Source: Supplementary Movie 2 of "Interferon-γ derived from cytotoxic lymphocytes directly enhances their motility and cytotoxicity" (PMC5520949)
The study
The authors graft ear skin expressing ovalbumin (OVA) in keratinocytes onto the flanks of mice with or without IFNγ, transfer OVA-specific cytotoxic T cells (CTL), and test what IFNγ does to CTL behaviour, in living mice and in co-cultures with keratinocytes.

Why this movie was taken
It is the IFNγ-deficient example, paired with a movie from a normal B6 recipient. An IFNγ-/- mouse received EGFP+ OT-1 CTL (green) before grafting with OVA skin. At day 19 after grafting the anaesthetised mouse was imaged by two-photon (multiphoton, MPM) microscopy at the graft edge. Left panel: EGFP fluorescence. Right panel: the same field with CTL detected by software as spots and their tracks overlaid (blue here; the paper colour-codes tracks by average speed). The overlay is analysis, not fluorescence. The methods give one image every 60 s; the printed clock runs from 0:00:00 to 0:21:24 (about 21 min). Scale bar 50 µm.

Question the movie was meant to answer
How do transferred CTL behave at the graft site in a host that lacks IFNγ, and do they change position over the imaging period?

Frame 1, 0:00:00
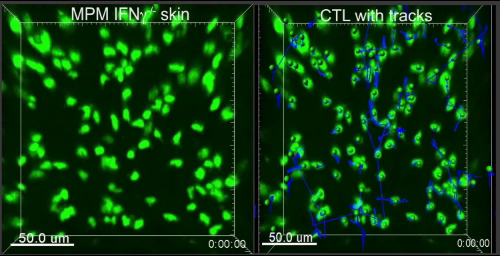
Effector OT-1 CTL have densely infiltrated the edge of the OVA skin graft by day 19, so lack of host IFNγ has not prevented them from getting there. Well over a hundred EGFP+ cells are scattered and clustered through the volume, with dimmer ones probably lying deeper. Their targets, the OVA-expressing keratinocytes, are unlabelled, as are matrix, vessels and other leukocytes, so contact and killing cannot be read directly.

Each OT-1 receptor recognises an OVA peptide on MHC class I (H-2Kb). In other tissues, CTL crawl by actin-driven amoeboid movement, then slow and round up or flatten against a target when the receptor engages. IFNγ generally raises MHC class I and chemokine expression, and could therefore affect both search and arrest. Here the host cannot make it, although the transferred CTL might, since their own genotype is not stated.

The CTL are a mixture of compact, rounded cells and ovoid or elongated ones roughly 10 µm long, some tapered. Elongation suggests polarised, potentially motile cells, but a still image cannot show movement. The tracks already drawn at time zero must summarise later positions: many stay close to their cell, while the few long straight jumps may be linking errors between crowded neighbours. The coming frames will test whether the CTL actually relocate.

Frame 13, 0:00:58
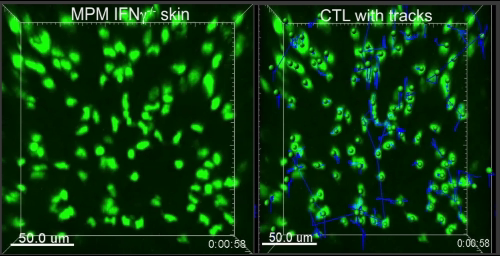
In this first minute the OT-1 CTL split into a still majority and an active minority. Most, including many isolated cells, hold position to within about 1-2 µm, so drift of the anaesthetised animal's skin cannot explain the others' movement.

Mid-field, an ovoid CTL stretches to roughly 14 µm and shifts about 7 µm toward the cell below, and a wedge-shaped neighbour lengthens and moves about 5 µm. Such polarised stretching fits amoeboid crawling, probably actin pushing the front while myosin retracts the rear, so some CTL can move without host IFNγ. Another elongated CTL rounds up almost in place, which could mean a pause, target engagement, or simply turning end-on to the view.

The crowded lower-right group rearranges too, but at one image a minute its members cannot be matched with confidence. The still cells may be arrested on antigen or merely between steps; one minute cannot say which.

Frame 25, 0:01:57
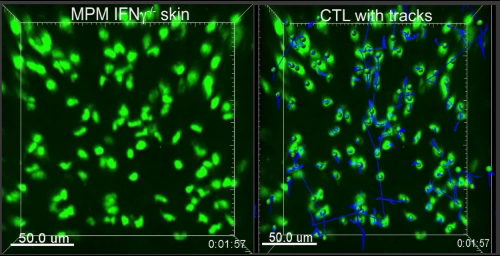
The OT-1 CTL that stretched in the first minute now seems to complete the crawling cycle. If its identity is followed correctly, its trailing end draws in by about 8 µm, its leading end advances about 5 µm, and the body becomes compact. This fits myosin-driven retraction after actin-led extension. Roughly 7 µm per minute is within the range known for T cells in other tissues, so crawling at that speed does not need host IFNγ.

The two CTL just ahead also appear displaced sideways, perhaps pushed or migrating themselves. Further down, a lobed CTL stretches and shifts about 4 µm, and a tapered one apparently joins the clump below it, unless it changed depth.

Most isolated CTL again stay within 1-2 µm, including several elongated ones, so an elongated shape alone does not mean travel. Antigen-driven arrest, adhesion or confinement could hold them.

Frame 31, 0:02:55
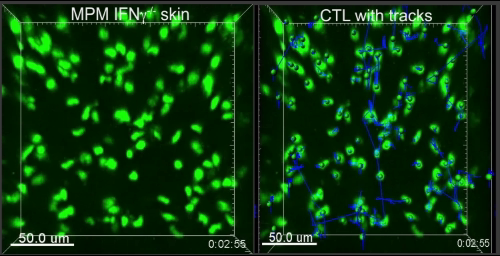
Some OT-1 CTL are crawling toward or past one another while much of the population stays put. In the mid-field cluster, an elongated CTL apparently draws up about 8 µm against its upper neighbour, leaving one mass roughly 12 µm across. They may share a target, be using the same path through the matrix, or simply overlap in depth. The elongated CTL just to the side shortens and shifts about 4 µm toward the next group.

In the trio at the left, one CTL stretches from about 9 to 13 µm and shifts about 5 µm away from its partners, so contact with other CTL does not hold it there. Higher up, an elongated CTL pulls in one end by about 6 µm and rounds up, as myosin-driven rear retraction would produce. Another near mid-field dims, becomes lobed and shifts about 4 µm, probably changing depth.

Several isolated, rounded CTL remain within 1-2 µm for a third minute. That favours sustained arrest or confinement over brief pauses, but does not show that they are engaging antigen.

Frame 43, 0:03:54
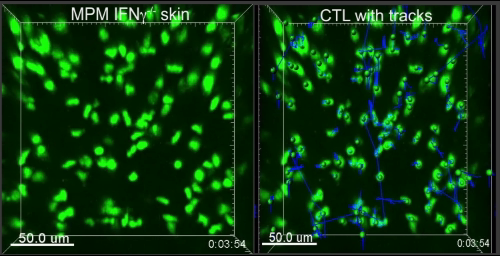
The OT-1 CTL that gathered into one mid-field mass now separate, so their close association was brief. In its place lie a compact ovoid cell and a slender one about 12 µm long, their centres roughly 10 µm apart. Because two CTL had apparently converged here a minute earlier, this is better read as separation than division. It favours passing or overlap in depth over a lasting hold on a shared target, although brief target contact remains possible.

Just below, a small rounded CTL stretches from about 7 to 10 µm toward its neighbour, so a rounded cell can repolarise within one sampling interval. To the side, an oblong CTL shortens from about 11 to 9 µm almost in place. The lobed CTL that had dimmed becomes compact and brighter again, consistent with returning in depth or gathering its cell body.

Most isolated CTL still hold position, whether rounded or elongated, so movement remains local and intermittent without host IFNγ; what holds the still cells remains unresolved.

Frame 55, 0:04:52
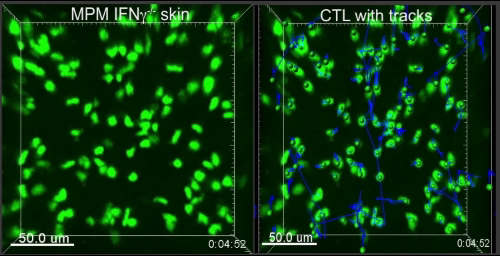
OT-1 CTL keep extending, retracting and exchanging neighbours, but this minute's largest displacement probably belongs to the tissue. The two that came apart mid-field continue to separate, their centres going from about 10 to 13 µm, and the slender one shortens to about 9 µm. This further weakens a lasting hold on a shared target. Below them, the small CTL that had stretched toward its neighbour becomes compact again, and the gap widens: a protrusion that brought no lasting contact. The oblong CTL between appears to merge into the regrouping cluster.

At least seven other CTL, dim and bright, jump about 5-10 µm in the same direction although they lie in separate places: above the cluster, near the left side and in a close pair at the lower left. Cells right beside them in the view hold still. One shared shift among distant cells is unlikely to be independent crawling; a layer of skin probably moved while those planes were scanned, for instance with a breath or twitch.

Next to the lower-left pair a third, elongated CTL becomes distinct. Its overlapping neighbours have moved off it, and no mitotic sequence is visible. Many isolated CTL remain in place.

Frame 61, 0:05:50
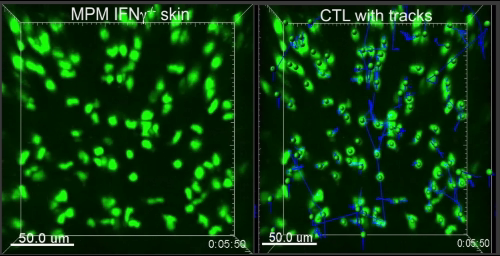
The OT-1 CTL that jumped together a minute ago have jumped back. Above the mid-field cluster, near the left side and in the lower-left pair, they return by about 5-10 µm to within roughly 1-3 µm of where they were two minutes earlier, including one dim cell that seemed to separate from the cluster's upper cell. A shared shift that reverses within a minute, in dim and bright CTL alike, fits one layer of skin being displaced and settling back. It should not be counted as crawling or as a response to a chemokine cue.

Other CTL move on their own. Higher up, a bright CTL that took no part in the jump shifts about 5 µm toward its upper neighbours, which favours active crawling. Next to the cluster, another turns from upright to crescent-shaped and moves about 3 µm toward it, suggesting cytoskeletal repolarisation. The small CTL that failed to keep contact rounds up almost in place.

At the upper right, a large profile resolves into two, probably overlapping CTL separating; division is not shown.

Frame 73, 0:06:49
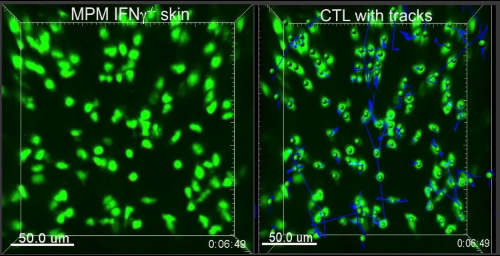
OT-1 CTL now move individually rather than as a group, which makes active crawling the better explanation for this minute's displacements. A compact CTL beside the mid-field cluster stretches from about 8 to 11 µm, becomes lobed and shifts about 5 µm, as actin-driven repolarisation would produce. Higher up, another bright CTL moves about 7 µm up against its neighbour, while lower down a slender one shortens slightly and shifts about 4-5 µm in a different direction. The CTL that jumped and returned with the tissue now nearly hold position.

Near the upward mover, a CTL with a faint side extension becomes a dumbbell, two small rounded lobes about 6 µm apart with a bridge between them. The new lobe sits where the extension was and the old one shrinks, so one CTL passing its body through a tight gap is likelier than division. The crescent-shaped CTL next to the cluster hardly changes, while a smaller one on the cluster's other side dims and broadens, probably changing depth.

Several isolated round CTL again stay within 1-2 µm, so their hold outlasts their neighbours' bursts of movement, but its cause remains unseen.

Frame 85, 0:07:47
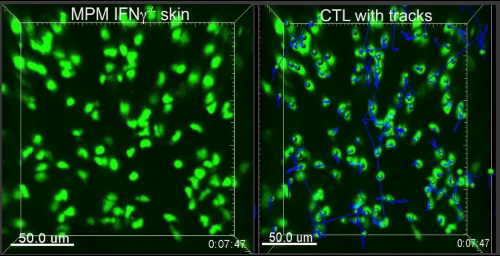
One OT-1 CTL now sustains its crawl. The cell beside the mid-field cluster that stretched and became lobed last minute shifts about 8 µm further and gathers into an upright ovoid, as expected when rear retraction follows protrusion. Pauses and bursts of travel thus coexist without host IFNγ.

Within the cluster, a diagonal body about 14 µm long appears where a round CTL sat above a waisted pair, with a separate wedge below. The diagonal body is probably the round CTL overlapping the upper member of that pair, and the wedge the lower member, as the cells slide past each other. At the right, two separate CTL meet in a C-shaped profile, by contact or overlap in depth.

Higher up, the dumbbell-shaped CTL has nearly completed its passage: the original lobe is reduced to a faint remnant, while the lobe on the extension side is now a compact, bright cell. This order, extension, dumbbell, transfer, fits one CTL squeezing through a gap better than two cells, division or a simple change in depth.

Isolated round CTL, and an elongated one to the side, still stay within 1-2 µm, whether held by antigen, adhesion or confinement.

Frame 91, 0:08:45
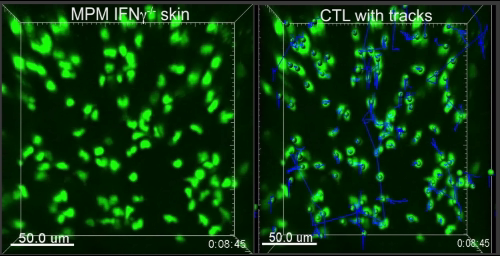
OT-1 CTL in the mid-field cluster are disentangling. The diagonal body resolves into an ovoid cell and a C-shaped one beneath it, confirming that two CTL had overlapped. The wedge-shaped CTL below appears to slide about 6 µm sideways and become long and tapered, as crawling would produce, although identities are uncertain here. The dome-shaped CTL underneath hardly moves, so crowding does not make every cell shift.

Just above the cluster, a CTL moves about 4-5 µm away and becomes cup-shaped. At the right, the C-shaped profile gathers into a broad wedge: its lower part stays where it was while the upper part comes down beside it, so one CTL is probably sliding past a stationary partner.

Other CTL change shape without travelling far. In the lower-right group one sends out a pointed extension, probably actin-driven probing, while its round neighbour stays put. Isolated round CTL hold within 1-2 µm for a ninth minute, which strengthens the case for sustained arrest or confinement, cause unseen.

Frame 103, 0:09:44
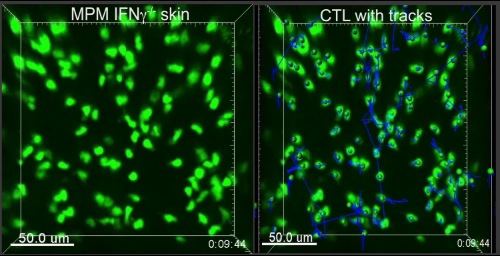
Several OT-1 CTL repolarise this minute, but few travel far. In the mid-field cluster, a compact CTL stretches from about 8 to 12 µm away from the group. The tapered one below it turns upright, shortens and shifts about 3 µm, and the C-shaped one straightens. The dome-shaped CTL, nearly still until now, draws out a point with little net displacement. These changes suggest a new actin-led front or trailing rear, without showing which. Below, a lobed CTL shortens to about 7-8 µm, consistent with rear retraction.

Clearer travel occurs higher up, where a bright CTL leaves its neighbours and moves about 7 µm. It is retracing its own path: this is the CTL that crawled up against them between 0:04:52 and 0:06:49, so it has reversed instead of moving on.

Near the lower-right group, an isolated round CTL extends a short pointed process while its body stays put, so held cells are not necessarily inert; it may be probing or anchored. In that group, the earlier pointed extension has withdrawn beside the unmoved round neighbour, which fits transient probing better than commitment to travel. Another isolated round CTL, below the cluster, remains still.

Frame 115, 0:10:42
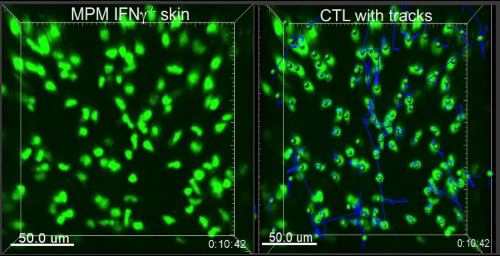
The OT-1 CTL are mostly remodelling within short distances, with a few clear relocations. Just above the mid-field cluster, a wedge-shaped CTL stretches from about 9 to 12 µm and shifts about 3 µm toward the group, while the round-topped cell above it follows by about 5 µm and rounds up: protrusion in one, gathering of the body in the other.

In the cluster, the CTL that stretched outward keeps its length, but its bulk shifts to the outer end and a narrow end faces the group. That suggests an outward front and a trailing uropod, though it has hardly advanced. The upright CTL below lengthens from about 9 to 12 µm; its dome-shaped neighbour stays put.

To the right, a dim CTL apparently moves about 7 µm, rounds up and brightens, probably changing depth as well. Farther out, one CTL slides about 4-5 µm alongside a stationary partner, which argues against shared tissue drift. Elsewhere, many isolated CTL remain held, cause still unseen.

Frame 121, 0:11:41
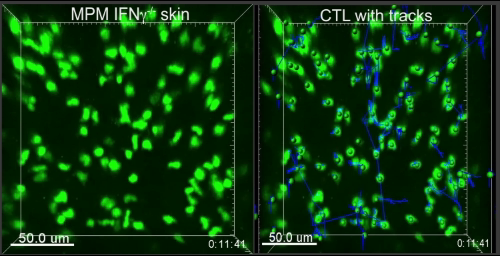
An OT-1 CTL from the mid-field cluster and the one just above it now apparently meet. The upper CTL advances about 5 µm toward the cluster, while the slender one, whose broad end already faced outward, draws in its tail. Together they form an hourglass-shaped profile about 16-17 µm long. They probably meet front to front, since each had its bulk or stretch directed at the other, perhaps on a shared matrix path or near a shared target, although overlap in depth could look the same.

In the cluster, the lower of two abutting CTL swings from diagonal to crosswise while its partner holds, so it repolarises with little net travel. The tapered CTL below withdraws its point and becomes compact, consistent with rear retraction or failed probing. To the right, a blurred CTL shifts about 4 µm toward its stationary neighbour.

In the lower-right group, a rounded CTL stretches against a dim, crescent-shaped cell, which shifts and turns upright, so being rounded and still is reversible for some cells. The isolated round CTL below the cluster holds within 1-2 µm again.

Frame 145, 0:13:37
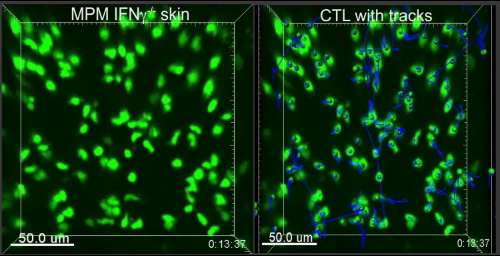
The two OT-1 CTL that met above the mid-field cluster stay together for two more minutes but reorganise. Their upright hourglass first thickens, then becomes largely crosswise, with a blunt end reaching about 6 µm outward. One is probably repolarising around the other, so the path along which they met does not fix where each turns next; overlap in depth still blurs the boundary.

Below, the CTL that had withdrawn its point stays compact for a minute, then lengthens from about 8 to 12 µm while its centre shifts only about 2 µm. Rear retraction or failed probing was therefore followed by renewed polarisation. Its slender neighbour curls into a hook. The cluster's upper partner dims and becomes two-lobed, suggesting deformation or a depth change rather than shown division.

The isolated CTL with a pointed process draws it in and rounds up, shifting about 2-3 µm away from the withdrawn end, as a retracting rear would look. Other isolated round CTL hold within 1-2 µm across both minutes.

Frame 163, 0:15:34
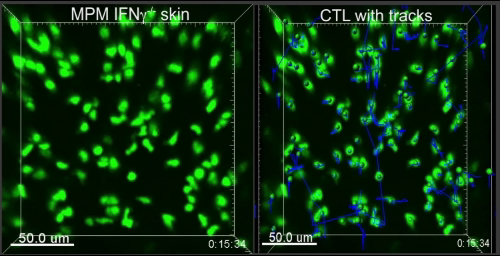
The OT-1 CTL pair above the mid-field cluster comes apart. Its joined profile first becomes L-shaped, then the upper cell draws about 7 µm away while the lower stays nearly in place, leaving their centres about 12 µm apart. Their association lasted only a few minutes, which argues against a durable hold on a shared target.

Two compact CTL show extension preceding movement. One below the cluster puts out a faint process, then stretches from about 7 to 11 µm and shifts 5 µm along it. The isolated one that had withdrawn its point sends out a new faint process, then lengthens and shifts about 3 µm that way. This order fits an actin-led front, so some held cells can resume searching without host IFNγ.

A slender CTL lower down travels about 9 µm, mostly in the second minute, while shortening. Two others retrace earlier paths. To the right, one leaves its stationary partner by about 8 µm, back toward where it stood before 0:10:42 and probably changing depth too. Higher up, the bright CTL that had left its neighbours at 0:09:44 crawls back about 9 µm against them. Other round CTL remain still, so restraint differs cell by cell.

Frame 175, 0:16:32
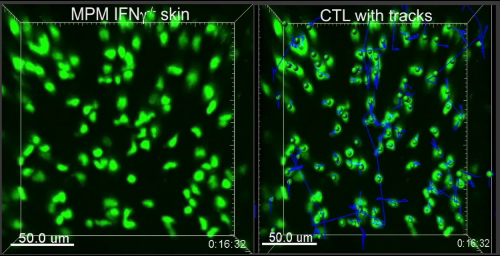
The OT-1 CTL mostly gather up their bodies this minute and travel little. Just above the mid-field cluster, the lower cell of the recently parted pair shifts its bulk about 4 µm toward the cluster and leaves a narrow lobe behind, as a CTL with a trailing uropod would. Its former partner edges further away, so both act independently after contact.

In the cluster, two abutting CTL blend into one broad wedge, by contact or overlap in depth. Below them, an elongated CTL shortens from about 11 to 8 µm almost in place, and the slender one lower down draws in its tapered end while advancing about 3 µm. Both fit myosin-driven retraction, with more travel in the second. In the lower-right group, two overlapping CTL part as one moves about 4-5 µm and becomes compact.

Isolated round CTL shift together by about 2 µm, which is tissue drift, so they remain held; what restrains them is still unseen.

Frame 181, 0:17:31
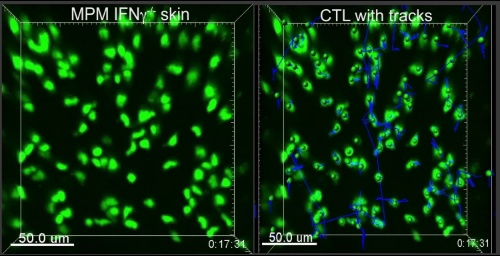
The OT-1 CTL are mainly withdrawing projections and turning, with little net travel. The CTL just above the mid-field cluster loses its narrow trailing lobe and becomes a diagonal rod about 10 µm long, its bulk shifting only about 2 µm. This supports the uropod reading, probably through myosin-driven retraction, but the cell swings into a new orientation instead of simply moving on.

In the cluster, the broad wedge retracts one pointed corner and stays unresolved as one or two CTL. Below it, an upright CTL stretches crosswise to about 10 µm and shifts about 3 µm, while its blunt neighbour holds. Further down, an angled profile separates into a wedge and a rod, so it was probably two touching or overlapping CTL; division is not shown. Nearby, another CTL draws in its tail and becomes ovoid.

The isolated round CTL below the cluster stays within about 1 µm. Remodelling without host IFNγ thus continues beside sustained restraint, whose cause remains unseen.

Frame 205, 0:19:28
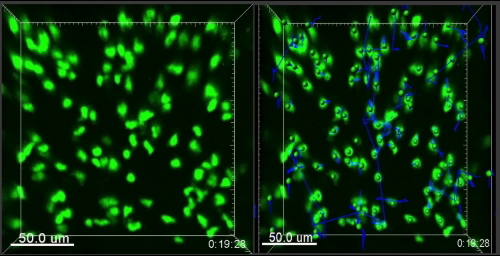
Several OT-1 CTL now turn shape change into short-range travel. Below the mid-field cluster, a CTL about 13 µm long first narrows to a neck behind a bulbous leading end, then draws up into a compact body about 6 µm ahead. This fits leading-end advance followed by myosin-driven rear retraction, probably through a tight gap. Higher up, another puts out a side foot in the first minute and shifts its bulk about 5 µm into it in the second.

The CTL just above the cluster bends, turns crosswise and nears it by about 6 µm. Its former partner stretches and follows by about 8 µm, so parting was not final; a shared path or cue is possible. Nearby, the CTL that had crawled back against its neighbours at 0:15:34 slims and leaves them again by about 8-9 µm, reversing along the same line.

Two elongated CTL outside the cluster round up, shifting about 3-5 µm; the one with recurrent processes does so back toward its earlier site. The isolated round CTL below still holds within 1 µm, so repeated local crawling and persistent restraint coexist without host IFNγ.

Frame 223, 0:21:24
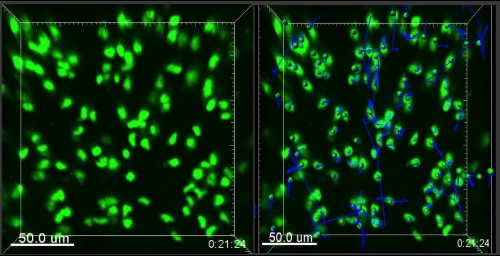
The OT-1 CTL end the movie as they have behaved throughout, remodelling and shifting locally. At the bottom, a hooked CTL draws itself into a compact body and moves about 6 µm toward its neighbour, while one farther along shortens from about 12 to 8 µm and shifts about 5 µm, both consistent with body contraction after extension. In the mid-field cluster, the lower crosswise CTL appears to lengthen beneath its partner, although a faint seam favours a second cell rising into view. Nearby, a rod-shaped CTL gathers into a tapered wedge with little travel. In the lower-right group, an arched chain resolves into separate cells.

The isolated CTL with recurrent processes puts out another faint one without following it, so it is probing more than relocating. The isolated round CTL still holds.

Over 21 minutes, local crawling coexists with persistent restraint without host IFNγ. Whether IFNγ changes that balance requires the B6 movie; target contact and killing remain unseen.

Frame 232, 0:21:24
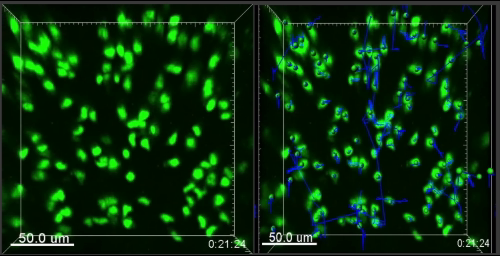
The OT-1 CTL show no change here because no biological time has passed: the clock stays at 0:21:24 and every cell keeps its outline and position, including those that were crawling a minute earlier. This stillness is the final time point being repeated, so it must not be read as the CTL arresting.

The final state therefore stands as described. CTL fill the graft edge without host IFNγ, some having crawled locally while others, such as the isolated round cell below the mid-field cluster, stayed put. Those held cells may be engaging antigen, adhering to matrix or confined by it, and with keratinocytes unlabelled this movie cannot choose between them. It also cannot exclude IFNγ made by the transferred CTL themselves, so it speaks only to loss of the host's supply.

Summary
EGFP+ OT-1 CTL already fill the edge of the OVA skin graft at 0:00:00, so they reached it without host IFNγ. From the first minute they behave unequally. Some apparently crawl in steps, lengthening and then drawing up the rear, at up to about 7-9 µm per minute (0:00:58-0:01:57, 0:06:49-0:07:47, 0:17:31-0:19:28). This fits actin-led protrusion followed by myosin-driven retraction, though neither was labelled. Others change shape, turn or extend processes without travelling, and a few shuttle back and forth over the same short path.

CTL in the mid-field cluster meet and part within minutes (0:02:55-0:04:52, 0:11:41-0:15:34), with overlap in depth blurring some contacts. The CTL that jump together at 0:04:52 jump back at 0:05:50, which fits a brief displacement of one layer of skin and is not crawling. Many isolated CTL stay nearly in place to 0:21:24; the round one below the cluster ends about 3-4 µm from its start, most of it shared drift. Antigen engagement, adhesion or confinement could hold them. No killing or division is shown.

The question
In this host lacking IFNγ, CTL stay at the graft edge in large numbers. Many keep their positions, while others relocate locally and intermittently, usually by several micrometres per step. After allowing for drift, about half of the starting positions within the frame still have a CTL within 3 µm at 0:21:24, against under a tenth expected by chance, though it need not be the same cell. The intervals 0:00:58-0:01:57, 0:06:49-0:07:47 and 0:17:31-0:19:28 show crawling. The long straight tracks are probably linking errors, so I do not count them as travel.

The movie answers the descriptive question partly: both behaviours are clear, but crowding, depth and one-minute sampling prevent reliable speeds or fractions for the population. In the paired B6 movie CTL also both move and stay, but it is sparser and noisier and its printed clock reaches only 0:00:23, so I do not compare rates. One movie per host cannot show what IFNγ does, and transferred CTL might supply IFNγ themselves.

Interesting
First, some CTL move repeatedly without getting anywhere. To the right of the cluster, one goes out and back over about 10-18 µm twice and sets out a third time by the end; above the cluster, another leaves and rejoins its neighbours over about 12 µm (back by 0:06:49, away by 0:10:42, back by 0:15:34, away by 0:19:28). A third passes its body through a dumbbell shape between two sites about 6 µm apart, four times (around 0:02:55, 0:06:49, 0:12:39 and 0:16:32), as if through a gap. The movement is fairly certain; confinement to a matrix track or attraction to one target could cause it. CD8 T cells in inflamed mouse lung also moved back and forth for tens of minutes before straight runs [PMC5647329]. Image collagen and keratinocytes together, for longer, and inhibit ROCK.

Second, several CTL groups keep their approximate sites from 0:00:00 to 0:21:24 while members rearrange, and some held CTL extend and withdraw processes, notably the isolated one at 0:09:44, 0:13:37, 0:15:34 and 0:21:24. That one also crawls about 5 µm out by 0:16:32 and mostly back by 0:19:28, so it is tethered more than arrested. Antigen-rich foci, follicles or matrix pockets could retain them. Compare grafts with and without OVA, add a calcium sensor, and block MHC class I to see whether anchoring ends.

Third, two CTL converge apparently front to front at 0:11:41, part by 0:15:34 and both shift toward the cluster by 0:19:28. A shared matrix path or cue could guide them; confidence is low because they may overlap in depth. Test with mixed CTL colours, collagen imaging and chemokine receptor blockade.

